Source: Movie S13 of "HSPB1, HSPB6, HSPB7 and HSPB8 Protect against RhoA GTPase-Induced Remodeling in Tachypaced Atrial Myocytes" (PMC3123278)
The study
The authors pace HL-1 cells, a mouse atrial muscle cell line, at a fast rate in culture as a model of atrial fibrillation. They overexpress individual human small heat shock proteins (HSPB1 to HSPB10) and test what each does to the cells' calcium signals and actin.

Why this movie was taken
It is the mock-treated partner of a movie of cells given siRNA against the cells' own HSPB1. These cells received a mock construct for 5 days, were transfected with HSPB6 24 hours before pacing, and were then paced at 4 Hz for 8 hours. They were loaded with the calcium dye Fluo-4 (green, brighter when calcium rises) and filmed live at 37°C on a spinning-disc (Nipkow) confocal microscope, 40x objective. According to the methods, cells were stimulated at 1 Hz during recording. Single panel, 200 frames; the caption gives 2 ms between images, but no clock is printed and the true interval is uncertain. No scale bar.

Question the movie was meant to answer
After 8 hours of fast pacing, what do the calcium signals look like in HSPB6-transfected cells whose own HSPB1 has not been knocked down?

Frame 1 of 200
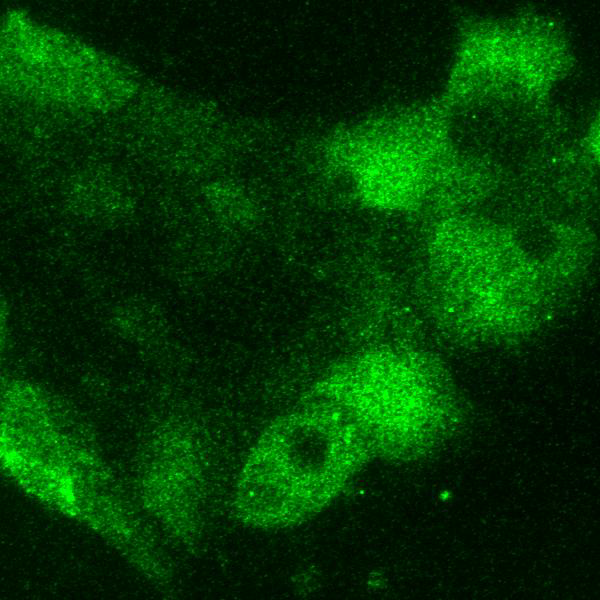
These HL-1 atrial muscle cells form a patchy, partly connected sheet. In such cells an action potential normally opens L-type calcium channels, and the entering calcium triggers a larger release from the sarcoplasmic reticulum through ryanodine receptors. SERCA and the sodium-calcium exchanger then clear it, while gap junctions help neighbours fire together. Each beat should therefore appear as a cell-wide rise and fall in Fluo-4. In earlier work, hours of fast pacing shrank these transients and disturbed actin, partly through loss of L-type current. The test here is whether cells carrying HSPB6, with their own HSPB1 intact, still produce transients after 8 hours at 4 Hz.

At this instant Fluo-4 is uneven: several compact or elongated cells are moderately bright, while the broad, flat cells between them are barely above background. The bright cells show diffuse cytoplasmic signal with no wavefront, so no local release is evident. Because Fluo-4 is not ratiometric, brightness could reflect resting calcium, dye loading or cell thickness, and some rounded bright cells may be stressed. The round dark areas within two of them are probably vacuoles or dye-poor nuclei. The dim sheet is probably between beats, but one frame cannot separate rest from a failed response; only a synchronous rise would show that coupling survives.

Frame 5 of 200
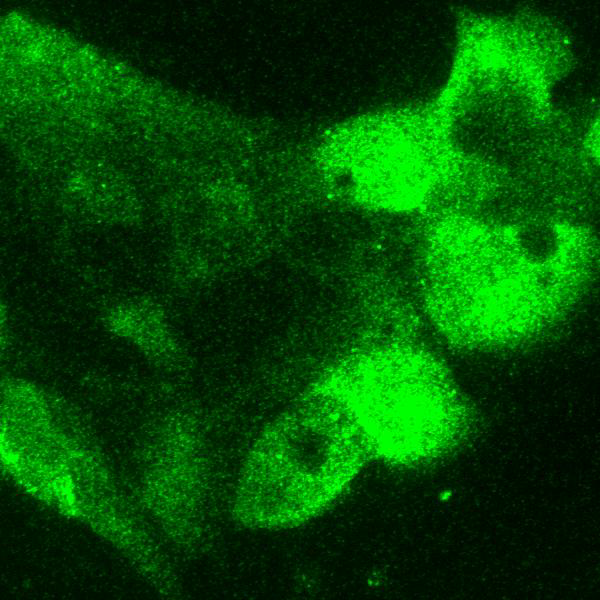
Cells across much of the field have begun a calcium transient, so excitation-contraction coupling still works in this culture after 8 hours at 4 Hz. Fluo-4 stays flat through frame 3, then climbs at frame 4 and steeply at frame 5 in the compact cells on the right and a small cell within the dim sheet. Several flat sheet cells rise too, by about 25 to 45%, which their low brightness makes easy to miss. Each responder brightens throughout its cytoplasm with no travelling front, and separated cells rise together, which fits an action potential opening L-type channels and triggering sarcoplasmic reticulum release better than a slow calcium wave. Shared field stimulation could explain the synchrony without gap junctions.

The response is uneven. In the oval cell, the end touching a strong responder and a strip along its outer flank brighten, though that strip could be a process of the neighbour; most of its interior has not changed. The elongated cells along the left edge stay flat. Brightness at rest therefore did not by itself mark stressed cells. The round area that stays dark amid rising cytoplasm is more likely a vacuole than a nucleus. The brightest cells are clipping, so their peaks will be underestimated.

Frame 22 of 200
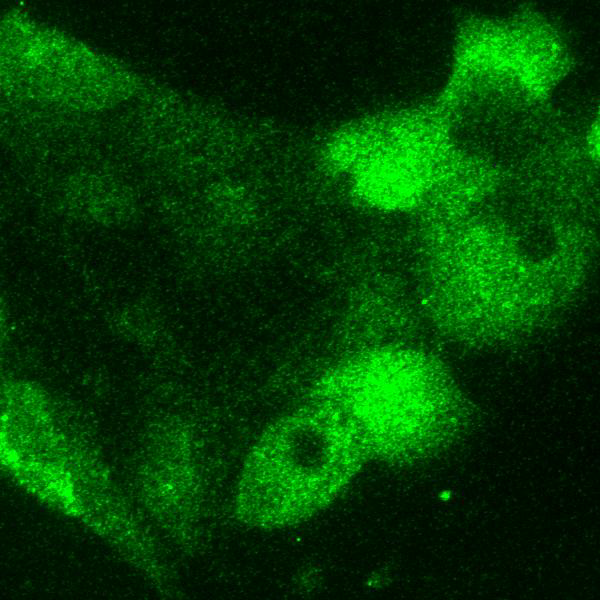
The responding cells completed the upstroke and are now clearing calcium, so release and removal both work here after 8 hours of fast pacing. Fluo-4 is at its brightest around frame 8, then fades steadily through frame 22, in the flat sheet cells as well as the bright ones. This fast rise and slower fall is consistent with ryanodine-receptor release closing while SERCA and the sodium-calcium exchanger pump calcium away. Finishing this much decay in about 30 ms would be implausibly quick for atrial cells, so the true frame interval is probably well above 2 ms.

Recovery differs between and within cells. The small cell in the sheet loses half its rise by about frame 16, the vacuolated cell and the outer cytoplasm of the compact cell touching the oval cell by about frame 18, and the upper compact cell's cytoplasm only by about frame 22. The centres of both compact cells stay clipped longest, so their own decay cannot be read yet.

The oval cell's interior brightens two to three frames after its neighbour, peaks around frame 13 and fades late. The elongated cells on the left still show little change.

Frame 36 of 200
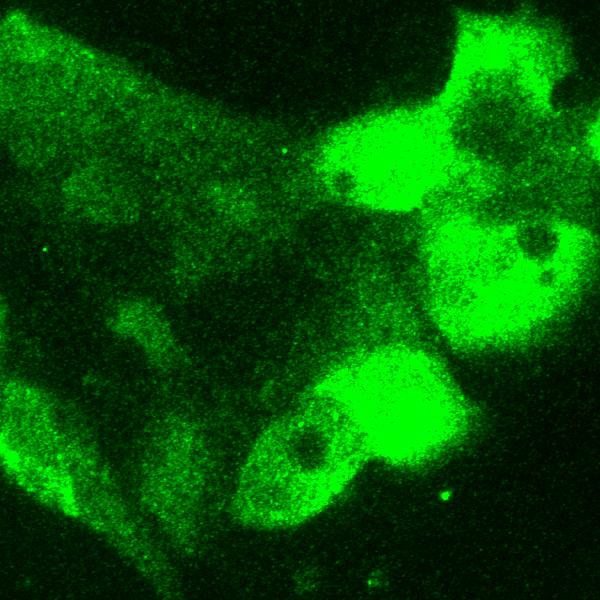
The same cells fire a second transient, so their stores refilled enough between beats to release calcium again. Fluo-4 kept falling until about frame 31, including in the two compact cells, so their removal was unfinished rather than failing. It then turns up at frame 34 and jumps by frame 36 throughout the cytoplasm of the compact cells, the vacuolated cell and the small cell in the sheet. The flat sheet cells rise again too, some by about 40%, so the dim sheet is beating rather than silent. Clipping hides the size of the beat in the brightest cells.

The upstrokes are about 30 frames apart. If each follows the stated 1 Hz stimulus, a frame lasts roughly 33 ms; 2 ms would imply an implausible 16 Hz.

The oval cell again brightens at the end touching its neighbour while its interior trails, which suggests a repeatable difference, perhaps late filling of a nucleus or weaker triggering deep in the cell. The elongated left-hand cells still barely respond. Small dark spots in two responders stand out as the surrounding cytoplasm brightens, so they are probably vacuoles already present.

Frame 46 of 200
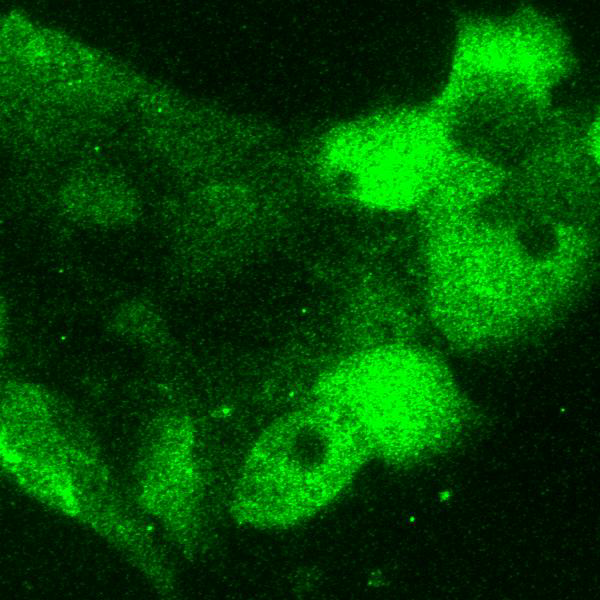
The responding cells are clearing calcium from their second beat, while a cell that seemed silent starts its own rise out of step. Fluo-4 falls fastest in the small cell of the sheet and in the outer cytoplasm of the compact cell touching the oval cell, each near half its rise by frame 45. The vacuolated cell and the upper compact cell's cytoplasm fall more slowly. The centres of both compact cells stay near saturation until about frame 45, so clipping still hides their true decay.

The oval cell's interior peaks only around frame 42 and keeps its signal as its neighbour fades, so its transient is delayed as well as smaller. The slender cell between it and the left edge begins a slight rise around frame 40, brightens clearly at frame 43 and is about 50% above rest at frame 46; the one at the left edge still shows no clear transient. A lag of 7 to 10 frames, perhaps 0.2 to 0.3 s, is long for well-coupled cells. Poorly coupled, late excitation or spontaneous sarcoplasmic reticulum release could explain it; whether it recurs at a fixed delay would help decide.

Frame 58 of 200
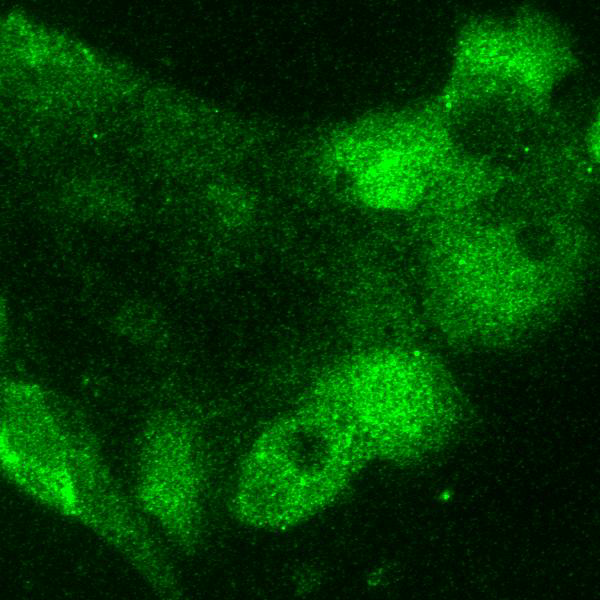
The responding cells are in the late phase of their second beat, still removing calcium, and no third release has begun. Fluo-4 falls gradually throughout the vacuolated cell and the dim sheet, and the centres of the two compact cells come out of saturation, so their decline is finally readable and confirms that they clear calcium rather than stay overloaded. This tail is much slower than the upstroke, as expected while SERCA and the sodium-calcium exchanger work against a shrinking calcium load. Both compact cells keep a brighter, rounded core, perhaps thicker cytoplasm but more likely a slower-clearing nucleus.

The slender cell peaks around frames 49 to 50 and has lost about half its rise by frame 58, so its late event is a full, reversible transient. The oval cell's interior also fades later than its neighbour. The left-edge cell remains bright without a clear transient. Small ups and downs shared by every cell, recurring about every four frames, are flicker rather than calcium. The dark areas lose contrast as cytoplasmic signal falls, supporting dye-free vacuoles. With upstrokes about 30 frames apart, the next is due around frame 65.

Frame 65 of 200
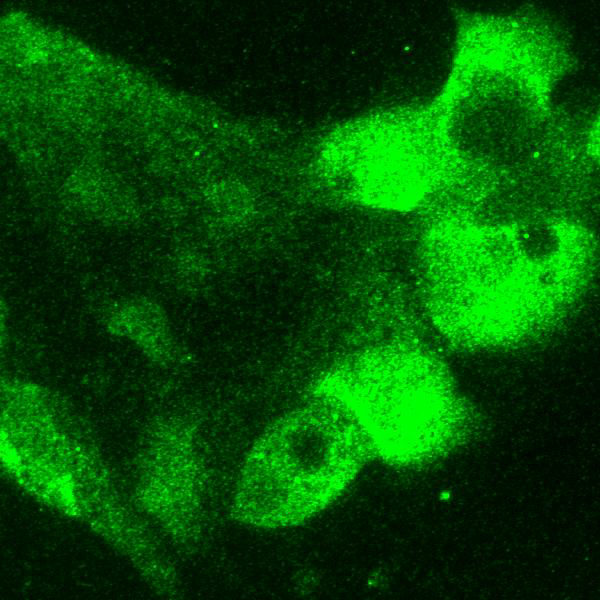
The responding cells fire a third release right when expected, so upstrokes near frames 5, 35 and 65 show a steady one-to-one rhythm, without skipped or extra beats so far in these cells. Fluo-4 drifts down until frame 63, so clearance continues right up to the next trigger. The vacuolated cell, the small cell in the sheet and the outer cytoplasm of the lower compact cell all rise at frame 64; the upper compact cell follows within a frame. Such a rapid, near-simultaneous rise again fits action-potential-triggered release through ryanodine receptors.

In the lower compact cell, the round middle that was brightest during the tail barely moves at frame 64 and then rises proportionally less than the surrounding cytoplasm. The upper compact cell's core and a rounded patch in the vacuolated cell behave alike. These are probably nuclei: in rat ventricular myocytes the nuclear transient lags the cytoplasm and decays more slowly (PMC6373492).

The oval cell brightens at its end near its neighbour, but its interior has hardly begun. The slender cell is still finishing its decline, and the left-edge cell stays unchanged. If the slender cell is following late excitation at a fixed delay, it should brighten around frame 73; a miss would favour sporadic release.

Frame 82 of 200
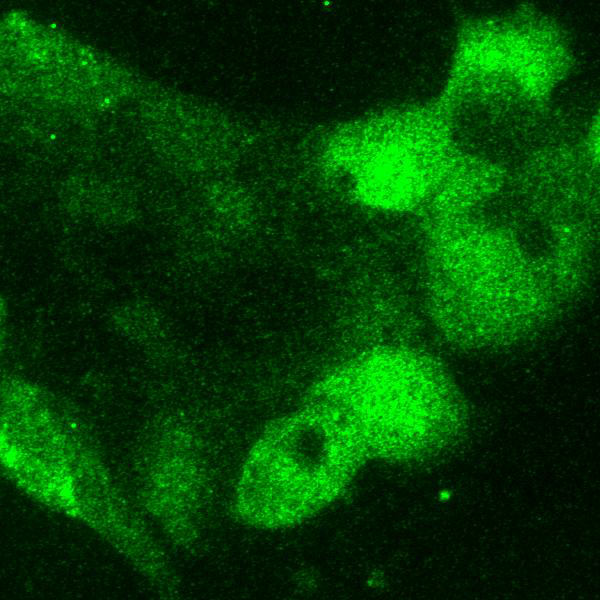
The responding cells complete a third release and clear it much as before, so neither release nor removal visibly fails from beat to beat. Fluo-4 peaks near frame 68. The small cell in the sheet loses half its rise by about frame 74, the lower compact cell's outer cytoplasm and the vacuolated cell by 77 to 79, and the upper compact cell's cytoplasm by about 82. The centres of both compact cells stay near saturation until about frame 77. The repeated slow clearing of the upper cell points to a stable difference in calcium load, buffering or SERCA and exchanger activity.

The oval cell's interior again peaks late, around frame 73, and fades so slowly that by frame 82 it nearly matches its neighbour. A rounded region in its lower half, dim during the upstroke, has filled in to match the cytoplasm. This is probably its nucleus equilibrating late, whereas the sharper dark area stays empty, as a vacuole would.

The slender cell shows no rise around frame 73; it settles back to rest by about frame 70. A fixed delay after every stimulus is therefore ruled out for this beat, leaving sporadic release or late excitation that is usually blocked.

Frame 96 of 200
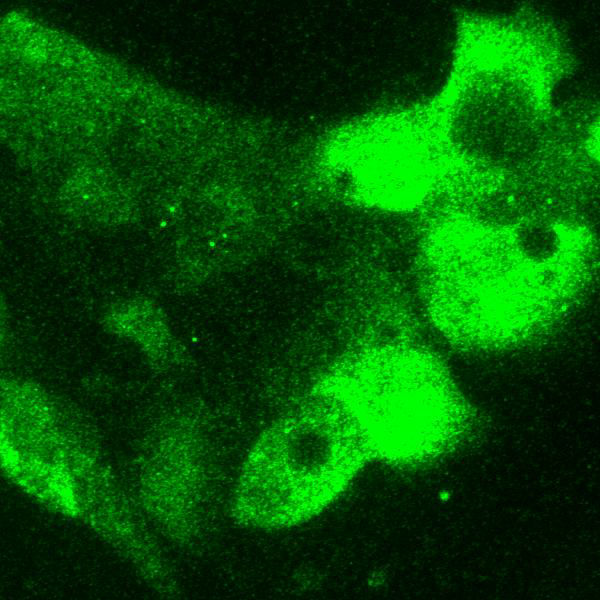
The responding cells clear their third load and fire a fourth release on schedule, so stores keep refilling and each trigger is still followed. Apart from flicker, Fluo-4 falls until about frame 91; by frame 94 it has turned up in the vacuolated cell, the small cell in the sheet and the outer cytoplasm of the lower compact cell, and by frame 96 the compact cells are near saturation too. Upstrokes near frames 5, 35, 65 and 95 show no missed or extra beats. The small cell, which does not clip, reached about 2.4 to 2.7 times rest in each of the first three, so there is no sign of alternating strong and weak beats.

The early risers are well separated, so a wave passing from one to another is unlikely; shared field stimulation fits better, with the upper cells trailing by at most about a frame.

The oval cell again rises mostly around its edge and near its neighbour, with its probable nucleus lagging. The slender and left-edge cells show no clear transient, but the flat sheet cells rise with this beat as with the others, so preserved calcium cycling extends across most of the field.

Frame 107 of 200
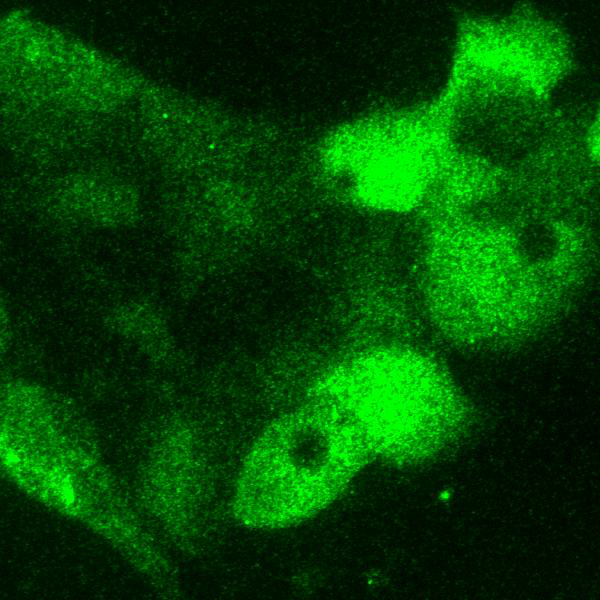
The responding cells reach the peak of their fourth release and are now clearing it, so removal still follows every beat. Fluo-4 is highest around frames 98 to 100. The small cell in the sheet loses half its rise by about frame 104 and the outer cytoplasm of the lower compact cell by about 106 to 107, with several sheet cells close behind; the main body of the vacuolated cell is a little slower. Both compact cells look saturated until about frame 106 only because their bright cores clip. This uneven clearing resembles earlier beats, which supports stable differences in SERCA and exchanger activity, buffering or calcium load.

Within the vacuolated cell, the lobe beyond the large vacuole clears sooner than the main body, whose rounded centre is slow. Both compact cells likewise keep a bright core as their margins fade. Slow nuclei explain both patterns, though thin cytoplasm close to surface exchangers may also clear sooner.

The oval cell holds its signal while its neighbour falls, and its lower half has filled in again, consistent with late nuclear equilibration. The slender and left-edge cells still show no distinct transient.

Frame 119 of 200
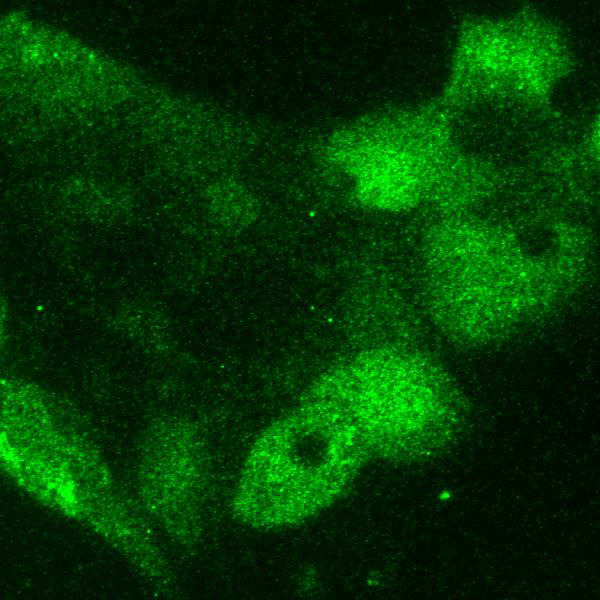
The responding cells are in the late, slow part of their fourth clearance, with SERCA and the sodium-calcium exchanger still lowering calcium and no extra release interrupting them. Fluo-4 falls overall in the vacuolated cell, the dim sheet and both compact cells, whose cores leave saturation around frame 111. The brighter frames at 109, 113 and 117 lift every cell and the dim sheet together, so they are flicker, not small beats.

No cell shows a wave or a lone rise during this decline. That suggests ryanodine receptors stay closed well enough between triggers to prevent cell-wide spontaneous release, though smaller leaks or sparks could escape this noisy recording.

The oval cell loses most of its own rise in this interval, but later than its neighbour, so the two again nearly match; its slow removal repeats. Both compact cells keep a brighter, rounded core, as slowly clearing nuclei would. The slender and left-edge cells stay roughly steady. If the rhythm holds, the fifth upstroke is due around frame 125.

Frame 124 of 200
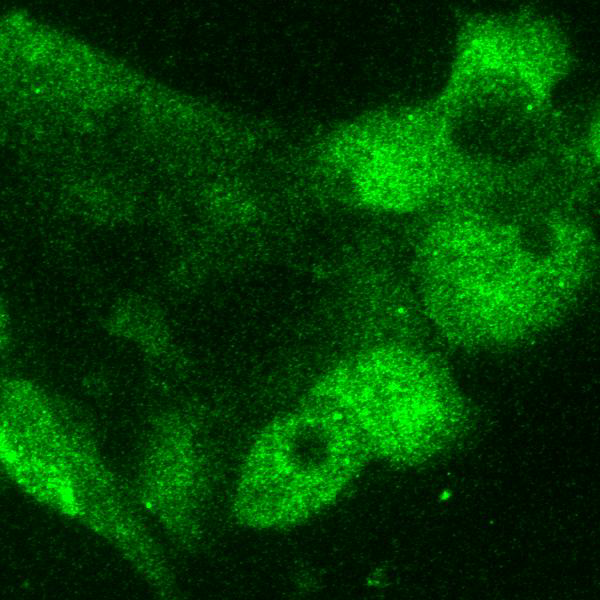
The responding cells start their fifth release on schedule, so after 8 hours of fast pacing they still answer every trigger seen so far. Apart from flicker, Fluo-4 drifts down through frame 123 as clearance finishes. At frame 124 it rises across the vacuolated cell, including the lobe beyond the vacuole, in the small cell of the sheet, and by about half in the outer cytoplasm of the lower compact cell. These separated cells start within the same frame, which fits action-potential-triggered ryanodine-receptor release under a shared stimulus.

The upper compact cell follows closely: its margins brighten by 10 to 25% while its core does not change. The lower cell's core is equally still. Neither core is saturated now, and thickness alone should have kept each proportionally brighter, so slowly exchanging nuclei are the better explanation.

The oval cell's interior shows no increase yet, consistent with its usual lag. Its resting signal before this beat is about 30% higher than before the first, although its outer flank and its neighbour have not drifted, so its resting calcium may be creeping up. The slender and left-edge cells still show no distinct transient.

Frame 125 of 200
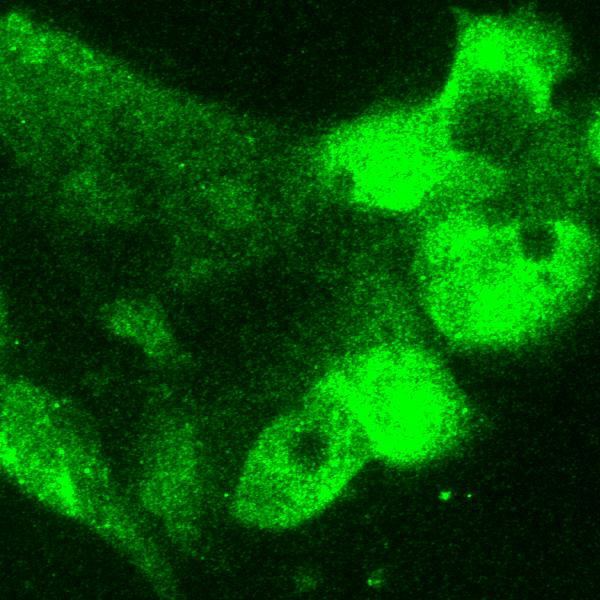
The responding cells are now in the steep part of their fifth release, with ryanodine-receptor calcium release outrunning removal throughout the cytoplasm. Within one frame, roughly 33 ms if pacing is 1 Hz, Fluo-4 jumps in the vacuolated cell, both compact cells and the cell at the upper margin. The flat sheet cells rise as well, by about 10 to 30% over the past two to three frames, while the left-edge cell stays flat, so this is calcium rather than flicker. No front crosses any responder, which again favours a cell-wide electrical trigger. The vacuole stays dark as the cytoplasm around it fills.

The cores of both compact cells brighten now, but less in proportion than their margins, which roughly double. Some clipping has begun in the cores, yet together with their stillness one frame earlier this fits nuclei filling a frame or so behind the cytoplasm.

The oval cell brightens by about a third at the end touching its surging neighbour and more along its outer flank, while its interior does not move. Contact-driven coupling is therefore possible; what lags is mainly the interior. The slender cell is still without a clear transient.

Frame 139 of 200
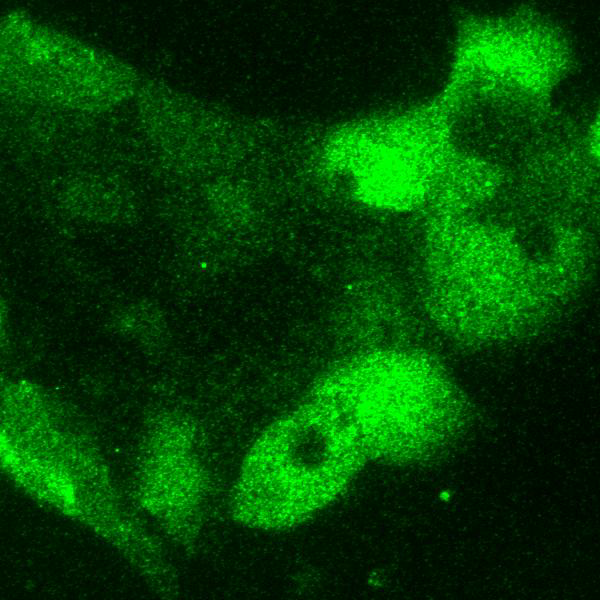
The main responders complete their fifth release and clear it, while the slender cell joins a beat for the first time since its lone late rise. Fluo-4 peaks around frames 127 to 130. The small cell in the sheet, the lower compact cell's outer cytoplasm and the vacuolated cell lose half their rise by about frames 135 to 138; the centres of the compact cells dim clearly only by frame 139. The oval cell's interior peaks around frame 134 and holds its signal as its neighbour falls.

The slender cell starts to brighten within about two frames of the upstroke, climbs gradually and peaks near frame 135, about 60% above rest. Its earlier rise began about 8 frames after an upstroke, so the delay is not fixed. Slow or partly blocked excitation that usually fails, or spontaneous release that happened to fall here, could explain it. The left-edge cell gains at most about 7%.

A flat cell at the far upper-left corner rises with this beat, by about a fifth, and holds its signal until about frame 136. The sheet cell beyond its border rises with it but has nearly emptied by frame 139, so the sharp border marks slower clearance in the corner cell, not a failure to spread.

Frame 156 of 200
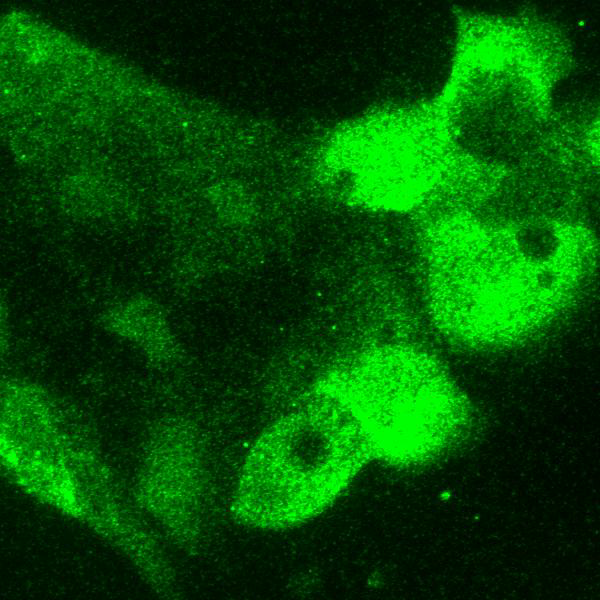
The responding cells finish clearing their fifth load and fire a sixth release on schedule, so every trigger seen so far has been followed and their stores keep refilling. Fluo-4 falls overall to about frame 153, apart from flicker. By frame 156 the vacuolated cell, both compact cells and the small cell in the sheet have risen strongly, and the end of the oval cell near its surging neighbour has begun to rise while its interior lags. The oval interior now rests about 40% above its level before the first beat, yet each rise adds a similar amount, so resting signal drifts upward without release failing. A slow gain in resting calcium is possible, though a change in thickness would look alike.

The slender cell dims over the same interval and is close to rest at frame 156. Its rise was thus a real, reversible transient, slower to peak and to clear than those around it.

The corner cell also fades, reaching rest by about frame 149. With the sixth beat it and the flat cell beyond its border brighten together, erasing the contrast between them, which confirms that both follow the stimulus and differ mainly in how fast they clear.

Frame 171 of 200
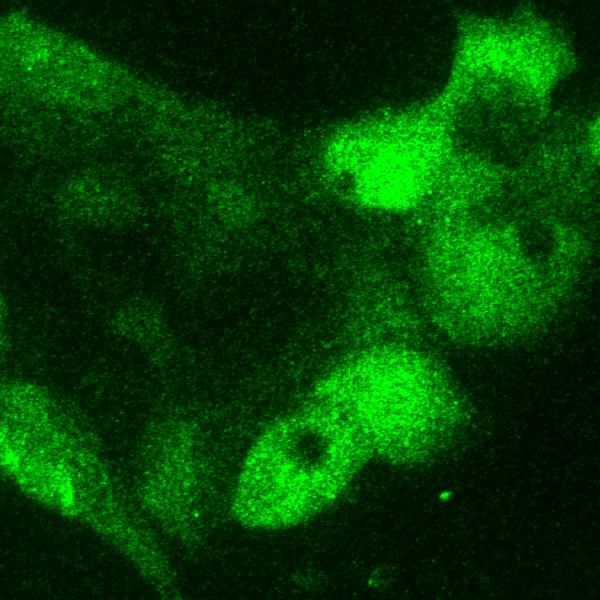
The responding cells complete their sixth release and clear it, so removal has kept up with every beat seen so far. Fluo-4 peaks around frames 157 to 160. The small cell in the sheet and the lower compact cell's outer cytoplasm lose half their rise by about frames 165 to 167, the vacuolated cell by about 169 and the upper compact cell's cytoplasm by about 171. The centres of the compact cells dim clearly only by frame 171. The oval cell's interior fills by about frame 163 and holds its signal until it matches or outshines its fading neighbour, so its late, slow transient repeats.

In the lower compact cell, the middle lagged its surroundings during the upstroke but is now the brightest part. Thickness alone would not reverse the relative change, which favours a nucleus that gains and loses calcium late.

The left-edge cell is no brighter at frame 171 than at frame 156, and it stays steady between apart from flicker. It keeps a strong resting signal without following the stimulus, so dye loading or persistently raised calcium is more likely than a hidden beat. The slender cell shows no transient this time, so its rises remain intermittent.

